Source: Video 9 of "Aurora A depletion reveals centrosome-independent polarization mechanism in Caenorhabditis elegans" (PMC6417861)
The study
The authors use RNAi, mutants, deformation in microchambers, laser ablation and physical modelling to ask what centrosomes and the kinase AIR-1 (Aurora A) do in symmetry breaking of the zygote.

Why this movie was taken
It belongs to a set in which a UV laser (10 pulses at 1 kHz at sites around a 0.5 µm circle) was aimed at the sperm-contributed centrosome at the end of meiosis II. A hit may destroy the centrosome or only bleach its label, so embryos were followed to tell which. The embryo expresses GFP::PAR-2, a posterior polarity protein that can load onto the plasma membrane, and GFP::SAS-7, which marks centrioles; both appear in the same single grey channel. No RNAi is mentioned. One panel; frames every 10 s; printed clock in min:s, 00:00 to 11:20. Whether 00:00 is just after the laser pulses is likely but not stated for this file. Imaging was to run until nuclear envelope breakdown. No scale bar; the embryo ends are not labelled.

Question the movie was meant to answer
After the laser is aimed at the centrosome, what happens to the centriole signal, and does PAR-2 appear at the membrane, when and where?

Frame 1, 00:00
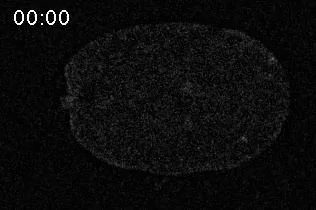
The one-cell worm embryo has to decide which end will be posterior, and here it has not yet visibly done so. In normal zygotes, the sperm brings in a centriole pair that becomes a centrosome near the cortex. Around the end of meiosis, this centrosome and its AIR-1 locally quiet actomyosin contraction. Cortical flow then carries anterior PAR proteins, including the kinase aPKC, away, and PAR-2, which aPKC otherwise keeps off the membrane, loads nearby; microtubules can also shield it from aPKC. The laser tests whether PAR-2 still loads, and where, once that cue is hit.

At this moment PAR-2 appears mostly cytoplasmic: GFP is dim throughout the cell, with only a weak, discontinuous rim and no convincing domain at either end. A faint body against one narrow end is probably a polar body, which would make that end the likely anterior, where meiosis normally finishes. Near the opposite end, a small spot lies at the cortex and another deeper in the cytoplasm. Either could be SAS-7 on centrioles, but PAR-2 in the same channel or other bright particles could look alike. A surviving spot would argue against complete loss, whereas a missing one could mean destruction or mere bleaching, so this frame cannot settle whether the centrosome was hit.

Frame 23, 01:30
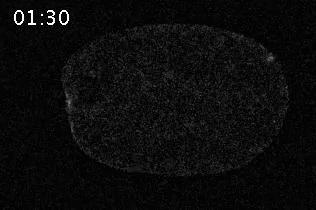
The zygote has not made a clear posterior domain by 01:30, but PAR-2 may be starting to load at the polar-body end. The membrane there has become somewhat brighter along a short stretch, strongest beside the polar body, while the membrane at the opposite end stays weak. If this lasts, PAR-2 would be accumulating away from where the sperm centrosome usually sits. It could equally be a remnant of the PAR-2 patch known to form near the meiotic spindle, or polar-body signal lying against the cortex. A patch inside this end that excludes GFP is probably the maternal pronucleus forming as meiosis ends.

The cortical spot at the far end persists in place, so it could be surviving SAS-7-labelled centrioles, though a laser scar or other particle would also stay put. The deeper spot flickers, and another near mid-cell brightens and then is lost, probably moving through the focal plane; neither reliably marks centrioles. Centrosome destruction remains unproven.

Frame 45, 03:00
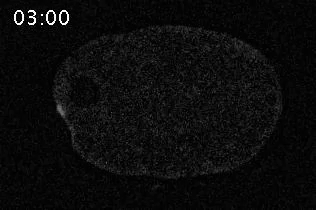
The maternal pronucleus is now assembling, so the zygote has left meiosis, yet PAR-2 has not spread into a clear domain. The round region that excludes GFP near the polar-body end has become sharply bounded, supporting the earlier identification. No sperm pronucleus can yet be recognised in the opposite half.

At the polar-body end, the cortex bulges outward and indents just beside the bright patch, probably because actomyosin tension is uneven there. The patch persists and stays compact. Stable PAR-2 loading remains possible, but the fold and the polar body could also concentrate membrane signal, so its brightness alone does not establish polarity.

The far cortical spot smears along the membrane at 01:50, lasts until 02:40 and is gone by 02:50. Spreading along the cortex suits a small membrane cluster, perhaps PAR-2, better than a compact centriole, and its loss weakens the idea of a permanent laser scar. A second small spot comes and goes on the lateral membrane between 02:20 and 02:50, so cortical GFP in this half appears in short-lived clusters; none of them reliably marks SAS-7 on centrioles.

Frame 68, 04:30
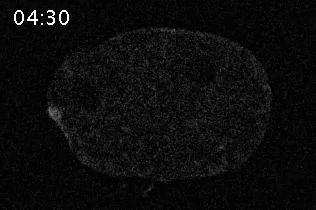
PAR-2 probably makes a short-lived attempt to load on the lateral membrane, in the half away from the polar body and about where a spot sat briefly before. A small cluster brightens there by 03:30, stays compact until 03:50, spreads along the cortex as an uneven strip by 04:00, breaks into pieces at 04:10 and is almost gone at 04:30. Its extended shape fits PAR-2 better than a SAS-7-labelled centriole. The loss could mean that aPKC or weak positive feedback kept it from becoming a stable domain, although membrane moving out of focus would look similar.

A GFP-excluding region emerges beneath this stretch from about 03:50 and grows clearer by 04:30. It is the first good candidate for the sperm pronucleus. If so, a surviving centrosome nearby could have promoted loading, but no reliable centriole spot accompanies it.

The polar-body-end patch outlasts the lateral one, but it has become rounder, which strengthens a polar-body contribution; PAR-2 on the adjoining membrane remains possible.

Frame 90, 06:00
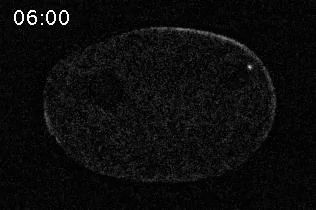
The zygote is now breaking symmetry: PAR-2 is building a membrane domain over the sperm pronucleus, on the stretch where loading failed earlier. A faint strip appears by 05:00, thickens into a hazy cortical band by 05:30, and by 06:00 forms a continuous arc along that flank, thinning toward the end opposite the polar body. PAR-2 probably now outcompetes aPKC there and reinforces its own loading.

From 05:30 a small spot emerges between this membrane and the GFP-excluding region, and by 06:00 it is compact and bright. This is the best SAS-7 centriole candidate so far. It strengthens the identification of the sperm pronucleus and suggests that the laser missed the centrosome or only bleached its label. The focus probably shifts near 05:40, so part of its brightening may not be SAS-7 recruitment. Its closeness to the domain fits centrosome-guided loading but does not prove it.

The polar-body patch drops out of view at 05:40 and leaves a smooth membrane arc about as bright as the posterior pole. PAR-2 therefore probably sits at both ends for now, with the stronger domain beside the sperm pronucleus. In zygotes lacking AIR-1, PAR-2 likewise accumulates at the anterior pole or at both poles (PMC7848089). The maternal pronucleus looks larger and starts to leave its end of the cell.

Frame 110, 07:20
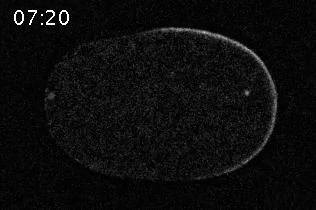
The zygote is resolving two PAR-2-bearing ends into a single posterior domain. PAR-2 strengthens along the first flank, closes around the pole by about 06:50 and has started onto the opposite flank by 07:20. Meanwhile, the smooth membrane arc at the polar-body end stays visible until about 06:40, then falls to background by 07:20. aPKC concentrated there may now be removing PAR-2, or the larger domain may be drawing on the same limited pool. The polar body reappears from 06:40, so its earlier disappearance was probably a focus change.

The maternal pronucleus keeps moving away from the polar-body end, covering about an eighth of the cell's length between 06:00 and 06:40, then becomes indistinct. Microtubules usually help such migration, although cytoplasmic flow can contribute.

The centriole candidate flickers rather than vanishing: it is absent at 06:10, bright again in nearly the same place beside the posterior membrane at 06:30, faint at 06:50, and back at 07:20, deeper and nearer the long axis. This is best read as a SAS-7-labelled centriole, or first one and then its partner, passing through the focal plane. Centrioles thus stay near the membrane while the domain grows, although this does not prove that the centrosome escaped damage.

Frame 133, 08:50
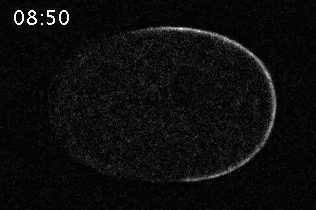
The zygote is bringing its two pronuclei together while its posterior domain spreads onto the second flank. At 07:30–07:40 two GFP-excluding regions lie in the posterior half. The one nearer mid-cell is probably the maternal pronucleus after its migration; the other, close to the posterior membrane and touching the centriole spot, is probably the sperm pronucleus. They come close between about 08:10 and 08:40, after which one region dominates the focal plane.

PAR-2 on the second flank roughly triples in brightness by 08:00, and its edge advances from about a fifth to two-fifths of the cell's length from the posterior pole by 08:20. The first flank's edge advances far less. From then the domain is nearly stationary and covers about half the cell outline, while the polar-body-end membrane is nearly free of PAR-2. This fits a balance between aPKC and PAR-2 self-reinforcement, although neither activity is seen directly.

The centriole candidate sharpens at 07:30, crosses toward the other flank until 08:00, then moves about a fifteenth of the cell's length toward mid-cell by 08:20. It dims and is lost by 08:40, as expected of a spot leaving focus. Its contact with the sperm pronucleus and directed travel strengthen its identity as SAS-7-labelled centrioles, probably moved by microtubule forces. Surviving centrioles make complete destruction unlikely, but do not show that the centrosome is undamaged.

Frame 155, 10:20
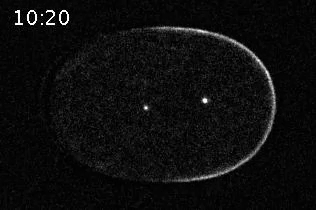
The zygote now carries two separate centriole foci lined up near its long axis, as expected when the centrosomes position themselves for the spindle. One SAS-7 spot enters focus on the posterior side, faint at 09:00 and bright by 09:10; a second, nearer mid-cell, is faint at 09:30 and bright by 09:50. Such quick appearances suggest centrosomes moving into the focal plane, probably as the nucleus-centrosome complex rotates, though the rotation itself is not visible. From 09:30 to 10:20 both foci advance toward the anterior, but the leading one goes more than twice as far, so their spacing grows from about a fifth to a quarter of the cell's length. A round GFP-poor nuclear region lies against the posterior focus at 09:20 and between the two foci from 09:30, so nuclear envelopes were probably still closed then; its contrast weakens toward 10:20.

Two foci strongly argue against complete centrosome destruction and favour a missed or bleaching-only shot. Their behaviour suggests working microtubule connections, although partial early damage remains possible.

Meanwhile PAR-2 stays at the posterior membrane and off the anterior. The edge on the second flank creeps a little further forward as PAR-2 there brightens. Polarity therefore holds while both visible centrosomes sit well away from the cortex.

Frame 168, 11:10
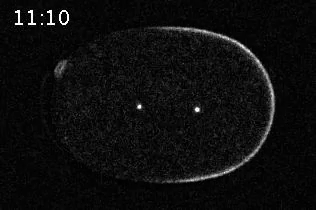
The zygote is centring its centrosome pair along the long axis and is probably opening its nuclei for mitosis. The GFP-poor region between the SAS-7 foci is still discernible at 10:30–10:50 but has nearly filled in by 11:00–11:10, while both foci remain visible. Entry of cytoplasmic GFP into the nuclear space is what nuclear envelope breakdown would produce; without an envelope marker this remains an inference.

Both foci drift together toward the polar-body end while staying about the same distance apart, so their earlier separation has stopped and the spindle is not elongating. Their midpoint comes closer to the middle of the cell but remains slightly posterior. In normal zygotes, dynein pulling on microtubules drives much of this movement. The line between the foci also tilts slightly back and forth, which suggests uneven pulling, although the tilts are small. The anterior focus blurs at 11:00 and is sharp again by 11:10, probably a brief change of focus.

PAR-2 holds its posterior domain with nearly fixed edges, and only a polar body returns anteriorly. The embryo therefore has one stable domain and two centriole foci, as expected if the laser missed or only bleached the label, though it does not rule out that damage delayed polarity.

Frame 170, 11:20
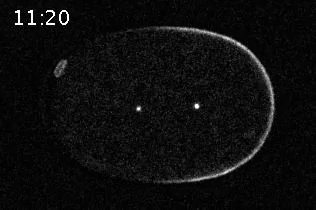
The zygote's centrosome pair rocks about its centre in the last ten seconds and barely travels. The two SAS-7 foci shift in opposite directions across the long axis, reversing the slight tilt of the line between them by only about six degrees. Their spacing is unchanged and their midpoint stays just posterior of mid-cell, so the spindle is not elongating. The opposed shifts suggest a linked pair under uneven microtubule pulling, probably by cortical dynein, but one small swing does not establish the spindle rocking known from later mitosis. The anterior focus dims slightly, which a small focus change could explain.

PAR-2 keeps its posterior domain, with no clear shift at either edge. The movie thus ends with PAR-2 at the end opposite the polar body and two surviving centriole foci. This favours a missed or bleaching-only shot, so the embryo does not show whether PAR-2 would load there without a centrosome. The space between the foci no longer excludes GFP, which fits nuclear envelope breakdown having occurred and would explain why imaging stops here.

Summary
The worm zygote becomes polarised when a local cue, normally from the sperm centrosome, lets PAR-2 load on nearby membrane. PAR-2 then reinforces itself, while aPKC removes it elsewhere; this chemistry is known from other work. Here PAR-2 is mostly cytoplasmic at 00:00. The maternal pronucleus assembles near the polar body by 03:00. PAR-2 loads briefly on a flank in the opposite half (03:30–04:10), and this patch is almost gone by 04:30. Loading returns there from 05:00, beside the probable sperm pronucleus. At 06:00–06:20 PAR-2 probably sits at both ends, but the polar-body-end arc is lost by 07:20 while the posterior domain closes around its pole. It then spreads along the second flank until about 08:20 and covers roughly half the cell outline. A centriole candidate brightens beside the domain by 06:00, reappears there at 06:30, and from 07:20 is followed inward with the sperm pronucleus. The pronuclei come together at about 08:10–08:40. Two SAS-7 foci then line up near the long axis (09:50–10:20) and drift anteriorly together, probably pulled through microtubules. The space between them stops excluding GFP by 11:00, which suggests nuclear envelope breakdown. The domain keeps its place while the foci are far from the cortex, so its upkeep no longer seems to need a nearby centrosome.

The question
The movie answers this partly. PAR-2 forms a stable domain from about 05:00, first on a flank and then around the end opposite the polar body; 06:00, 07:20 and 08:20 show this best. Centriole fate is less continuous. Spots at 00:00 are ambiguous, none is distinct at 03:00, a good candidate is present at 06:00 and 06:30, and two clear foci are present at 10:20 and 11:20. These foci make complete destruction unlikely and favour a missed or bleaching-only shot. The study's successful-ablation movie differs in both respects: PAR-2 builds lasting domains at both poles, and no pair of bright SAS-7 foci appears. This embryo's return to a single domain therefore fits a surviving centrosome, and it cannot show where PAR-2 loads without one. Loading may have been late. PAR-2 precedes pronuclear meeting by about 3 min here but by 5–6 min in the study's untouched control movie. These are single embryos whose clocks are not shared, so partial damage is possible but not shown.

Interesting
1. PAR-2 loads, disappears and reloads on the same stretch of flank. The cue may initially be too weak to overcome aPKC, or the membrane may have left focus; I am moderately unsure. Image z-stacks with labelled aPKC, and test whether partial aPKC inhibition stabilises the first patch.

2. The membrane at the polar-body end carries a smooth arc, as bright as the posterior pole at 06:00, that fades after 06:40 as the posterior domain strengthens. The polar body is out of view from 05:50 to 06:30, so membrane PAR-2 is the likely source. A second site may thus compete and lose once the centrosome acts; in the ablated embryo the anterior site persists. Confidence is moderate, because the focus changes near 05:40. Label the polar body separately, measure both membrane pools and vary PAR-2 dose.

3. The final SAS-7 foci are much brighter than any early candidate, and the posterior one looks somewhat larger. In the control movie SAS-7 is bright from the start. Bleached label may have been replaced here, since maternal SAS-7 is recruited where daughter centrioles form (PMC5342823). The late brightness is clear, but focus could explain the difference from earlier frames and between foci, and the control may have been imaged differently. Compare z-stacks of deliberately bleached and untouched embryos, using a second centriole marker.

